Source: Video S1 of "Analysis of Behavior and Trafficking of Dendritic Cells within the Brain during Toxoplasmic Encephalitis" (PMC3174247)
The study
The authors infect reporter mice with the parasite Toxoplasma gondii, which persists in the brain as tissue cysts, and use two-photon imaging, flow cytometry and cell transfers to study CD11c+ cells (dendritic cells and microglia) in the infected brain.

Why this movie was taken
It is part of the basic description of CD11c+ cells in the infected brain, in a region with parasite cysts. It shows a live brain slice, kept at 37°C in oxygenated medium, from a CD11c-YFP mouse 21 days after infection with the Pru-OVA tdTomato strain. Yellow: CD11c-YFP cells. Red: tdTomato parasites (cysts). Green: OT1-GFP T cells, specific for an ovalbumin peptide and transferred before infection; the parasites secrete ovalbumin. Blue: second harmonic signal from tissue structures. Single panel, 30 µm stack; the printed clock runs from 0 to about 23 min 35 s over 72 frames, about 20 s apart on average. No scale bar is visible.

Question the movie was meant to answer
How do CD11c-YFP cells behave over time in a brain region containing parasite cysts, and where are they relative to the cysts?

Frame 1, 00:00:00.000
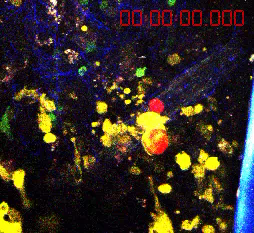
Three weeks after infection, this brain slice holds a chronic standoff between *Toxoplasma* and the immune cells recruited or activated around it. In other work, the parasite persists as slow-growing bradyzoites inside walled cysts, mostly within neurons, while T cells and IFN-γ-activated myeloid cells restrain it. CD11c is scarce in the healthy adult forebrain, on under a tenth of microglia (PMC11102220), so the many CD11c-YFP cells here probably reflect inflammation; the reporter alone cannot separate infiltrating dendritic cells from activated microglia. The parasites secrete ovalbumin, so CD11c+ cells that acquire it could present its peptide to OT1 T cells. The movie asks whether CD11c+ cells patrol, stay put or gather at cysts.

At the start, the CD11c+ cells are already dense and varied: many are compact and rounded, while a few extend long processes, which may mark microglia-like or migrating cells. Two round tdTomato bodies, probably cysts, lie at the centre against a large YFP-bright mass. The smaller abuts it, and the larger is partly rimmed and overlapped by YFP, suggesting close contact or engulfment, although cells stacked through 30 µm could look the same. The few OT1-GFP cells lie away from the cysts, several near fibres giving second harmonic signal, probably collagen, while another OT1-GFP signal lies directly against a column of CD11c+ cells. Motility cannot yet be judged.

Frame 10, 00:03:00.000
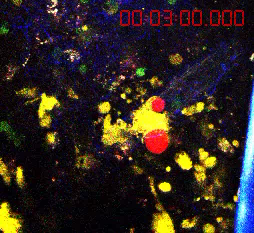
The CD11c+ cells hold both cysts, but their contact surface rearranges fast. YFP first creeps further round the larger cyst, following roughly two-thirds to three-quarters of its outline by 0:40, then clears by about 1:20, exposing an almost complete round tdTomato profile. From about two minutes, YFP curves around one side of the smaller cyst, and by three minutes it forms a thick cap. One or more cells may be sliding and spreading over the cyst surfaces by actin-driven protrusion. However, fibres far from the cysts lose second harmonic signal, which cannot bleach, so part of the slice is moving in depth; this could bring different parts of a stationary mass into view.

Engulfment of the larger cyst now looks less likely than a thin cell sheet lying over it, and neither cyst visibly breaks up. Most rounded CD11c+ cells stay near their starting positions, so activity here is mostly local reshaping. The bright OT1 cell nearest the cysts also stays put. The OT1-GFP signal against the CD11c+ column shrinks and is largely lost within about two minutes, while a faint one appears beside the smaller cyst, through arrival or drift.

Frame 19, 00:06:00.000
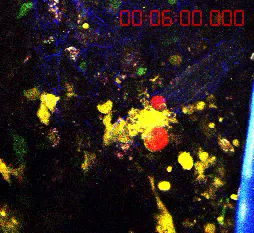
The CD11c+ cells at the cysts keep reshaping without leaving, and their contact proves transient. By four minutes, YFP has spread across most of the smaller cyst; it then withdraws, leaving only a remnant at the cyst's base by six minutes. Meanwhile the mass grows ragged, with small protrusions, and late in the interval YFP reappears over one side of the larger cyst. Such probing probably reflects actin-driven extension and retraction, though some depth drift persists. Because both cysts stay round and intact, the smaller cyst's cover looks like temporary overlap, not completed engulfment.

Most rounded CD11c+ cells hold position, and a long-process cell keeps its extension, so little patrolling is evident. Some OT1 cells are livelier: one moves and changes shape among the fibres far from the cysts, and another appears at the tissue edge and elongates. The one nearest the cysts barely moves, and the faint OT1 signal beside the smaller cyst has gone, so no lasting contact with the cyst is established there.

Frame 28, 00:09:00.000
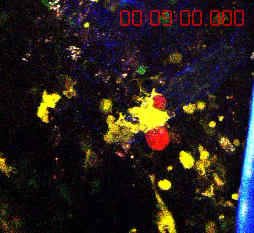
The CD11c+ cells nearly ring the larger cyst, let go, and shift their cover to the smaller one, all within three minutes. Faint YFP mixed with tdTomato over the larger cyst suggests a thin sheet on its surface. By 6:40 a thin YFP rim follows roughly two-thirds to four-fifths of the cyst's outline, including the far pole, and by 7:20 a broad lobe covers about half of the cyst. That lobe is largely gone by 8:00, and the cyst is bare except where it touches the mass. Meanwhile YFP advances along the smaller cyst, flanking and overtopping it with pointed protrusions by nine minutes.

The rim comes and goes in about two minutes while nearby rounded cells hardly change, so this probably reflects real, actin-driven surface probing. Depth drift, a slow one-way loss of cells and fibres mainly far from the cysts, explains it poorly. Neither cyst shrinks or breaks, so even this nearly encircling rim looks like contact without engulfment; antigen uptake cannot be seen.

Away from the cysts, a paired CD11c+ cluster becomes angular without leaving. The nearest OT1 cell stays put. A broad OT1-GFP signal at the opposite tissue margin creeps inward and fades, and the elongated OT1 cell at the tissue edge is lost from view.

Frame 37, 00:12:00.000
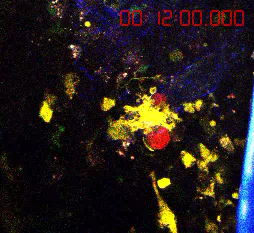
The CD11c+ mass wraps the larger cyst again, this time from one side and less completely than at 6:40. After a bare start, YFP creeps over the cyst's near face by 10:00, forms a collar by 10:40 and sends thin arms down both flanks by 11:00. The arms behave differently: one retracts, while the other persists as a thin crescent that reaches further round the cyst by 12:00. Such lamella-like extension resembles a phagocytic cup, but it never closes and the cyst stays round. The narrow dark gap under the crescent may be unlabelled host-cell cytoplasm or cyst wall, in which case the CD11c+ cell would be touching the infected cell rather than the parasites.

Ring-tipped protrusions also form along the mass, possibly membrane ruffles or cups, and YFP speckles the edge of the dimming smaller cyst. A long, hair-thin YFP process becomes traceable between the smaller cyst and the nearest OT1 cell, which may be a fine microglia-like branch extending or drifting into view.

Elsewhere, one member of the CD11c+ pair fades, through movement or depth drift, and several rounded cells become angular in place. The nearest OT1 cell flattens and dims without approaching the cysts.

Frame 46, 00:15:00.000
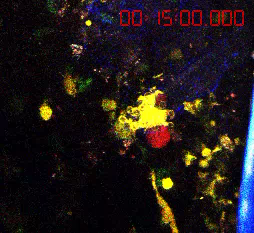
OT1 T cells now supply most of the movement, while the CD11c+ cells keep reshaping in place. One OT1 cell travels several cell widths in three minutes, passing a bright CD11c+ cell and reaching a second by about 14:00. It then moves along that cell's side and lies beside it at 15:00. Another OT1-GFP signal appears between the long-process cell and its compact neighbour, and a fainter one nears the larger cyst. These cells may be scanning CD11c+ cells for ovalbumin peptide, but brief proximity in a stack does not show antigen recognition.

At the larger cyst, the CD11c+ crescent shortens and thickens by 13:00, then is largely withdrawn between 14:00 and 14:40, leaving the cyst intact: another incomplete wrap. YFP meanwhile arches over the smaller cyst. Ring-shaped YFP profiles multiply along the mass, perhaps macropinocytic cups or vacuoles, though blebbing from slice stress is possible.

The long-process cell's body thins and dims, through reshaping or depth drift.

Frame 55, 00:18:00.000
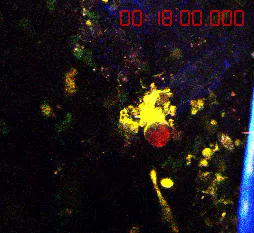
OT1 T cells break off their encounters with CD11c+ cells. The one lying along a CD11c+ cell separates by about 15:40, after less than two minutes of proximity, then turns back toward the fibres. The OT1 cell beside the long-process cell also leaves: it moves toward the larger cyst, halts short of it for about a minute, then veers sideways and stretches faintly toward an angular CD11c+ cell. Another appears near the leftmost rounded CD11c+ cell. Such brief contacts fit scanning better than prolonged, antigen-driven arrest, although arrest could occur outside this window.

The CD11c+ mass begins another incomplete wrap. YFP spreads over the larger cyst's near face from about 16:40, then clears from most of it by 18:00, leaving a thin rim along that side. At the smaller cyst, YFP mixes with the tdTomato from 16:00 and stays, so this cover is steadier. New knobby lobes push out beside it.

Several rounded CD11c+ cells dim without travelling, probably partly through depth drift, while the long-process cell's tip swells as its body thins.

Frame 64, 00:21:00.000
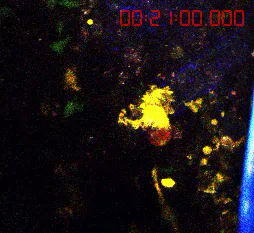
The CD11c+ mass wraps the larger cyst again, then trades the thin arm for a broad advance. By 18:40 a YFP crescent reaches down the same flank as at 12 minutes, again leaving a dark gap; it persists to 19:20 but is gone by 20:00. A thick lobe then spreads over the cyst's near face and by 21:00 hides roughly its upper third. Return to the same flank suggests repeated probing by a resident cell rather than progressive engulfment. YFP also mixes with the exposed tdTomato from 20:00. The tdTomato itself has been fading gradually since about nine minutes, with no sharper drop under this cover, which fits bleaching or depth drift better than parasite killing.

Beside the cysts, the knobby lobes rearrange into an arm curving round a space without clear tdTomato, so cup-like shapes form without visible parasites inside. A CD11c+ cell near the strong second harmonic structure extends processes to both sides while its body stays put.

One OT1 cell rounds up and lingers between two CD11c+ cells, moving only about a cell length; another drifts away, then slows. The lingering may be a longer contact, but recognition remains unproven.

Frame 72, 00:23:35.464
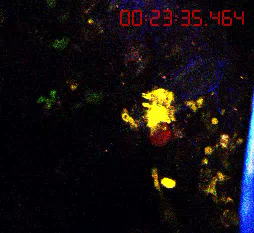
The CD11c+ mass makes its thickest sweep round the larger cyst, though a less complete ring than at 6:40, then lets go within about a minute. Between 21:20 and 22:00 a thick YFP arm sweeps down the flank probed before, and by 22:20 it hooks under the cyst's far pole. By 22:40 the flank has thinned, leaving a bright patch at that pole, and by 23:20 the arm is gone and the cyst is round and intact. This speed suggests actin-driven extension and retraction. The uncovered tdTomato is free of YFP again but no brighter than before, so its slow fading is not undone by removing the cover; bleaching or depth drift remains likelier than killing.

The lingering OT1 cell elongates and moves off toward the mass. Another appears from 22:40 beside the site of the faded leftmost CD11c+ cell, more than a cell length from where the first had lingered, and becomes lobed; no stable contact is shown. The curved arm looks severed in the last frame, but many cells dim abruptly and together there, so an incomplete last stack or a depth change could hide the link.

Overall, most CD11c+ cells stay in place, while those at the cysts probe repeatedly without visible engulfment.

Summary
In the chronically infected brain, CD11c+ cells accumulate around persisting *Toxoplasma*. In other work, cysts lie mostly inside neurons, and T cells and activated myeloid cells restrain the parasite. Here a YFP-bright mass, one cell or several, lies against two round tdTomato bodies, probably cysts, throughout. It stays in place but reshapes constantly. Its cover of the larger cyst rises and falls: extensive at 0:40, most complete at 6:40, when a thin rim follows roughly two-thirds to four-fifths of the outline, partial near 11:00–14:00 and 18:40–20:00, and thickest near 22:20. Each time it withdraws, and the larger cyst remains round. YFP covers the smaller cyst more steadily from about 16:00, and its tdTomato can hardly be told apart at the end. Most other CD11c+ cells change shape without travelling. OT1 T cells move more, and one stays beside a CD11c+ cell for less than two minutes around 13:40–15:40 before turning away. Second harmonic signal, which cannot bleach, almost vanishes from fibres far from the cysts but mostly persists beside them, so much of the tissue is leaving the imaged depth. Disappearances there are not evidence of departure or death, and bleaching may add to the fading of fluorescence.

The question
The movie answers the question partly. CD11c+ cells occur both at the cysts and scattered away from them. The mass directly adjoins both cysts in the projection throughout, while rounded cells nearby, such as the compact one beside the long-process cell, largely hold position from 0 to 23:35. Behaviour at the cysts is mainly local extension and retraction: the rim at 6:40, the nearly bare cyst at 9:00, the crescent at 18:40 and the hook at 22:20 show this best. Slow one-way drift explains such reversals poorly. Sustained patrolling and recruitment are not evident. Overlap within a 30 µm stack cannot prove membrane contact, but the study's own rotating 3D view of another cyst shows YFP enclosing much of its surface. Two cysts in one slice cannot establish preferential gathering. Engulfment and antigen presentation remain unanswered.

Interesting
1. The mass revisits the same side of the larger cyst near 6:40–7:20, 12:00, 18:40 and 22:00, sometimes leaving a dark gap. It may be probing the infected cell or cyst wall without triggering phagocytosis. In other work, brain macrophages release a chitinase toward cyst walls and can lyse cysts (PMC3510238), so contact could matter without engulfment. I am confident of the repeats, less so of the cause. Labelling neurons and cyst wall, with z-resolved imaging and actin inhibition, would test this.

2. Ring-shaped profiles are present along the mass from the first two minutes and become more numerous, with knobby lobes, from about nine minutes. They could be macropinocytic cups or vacuoles, or blebbing from slice stress. I am confident of the shapes but not their identity. Fluorescent dextran uptake, membrane and death dyes, and intravital imaging would separate these.

3. Both cysts' tdTomato fades gradually from about nine minutes, and the larger cyst does not regain its signal when YFP withdraws. The smaller cyst's signal is also mixed with YFP from 16:00. Bleaching or drift, plus covering of the smaller cyst, is likelier than uptake or killing; my confidence in uptake is low. Separate z-planes, a stable cyst-wall label and post-fixation electron microscopy would decide.

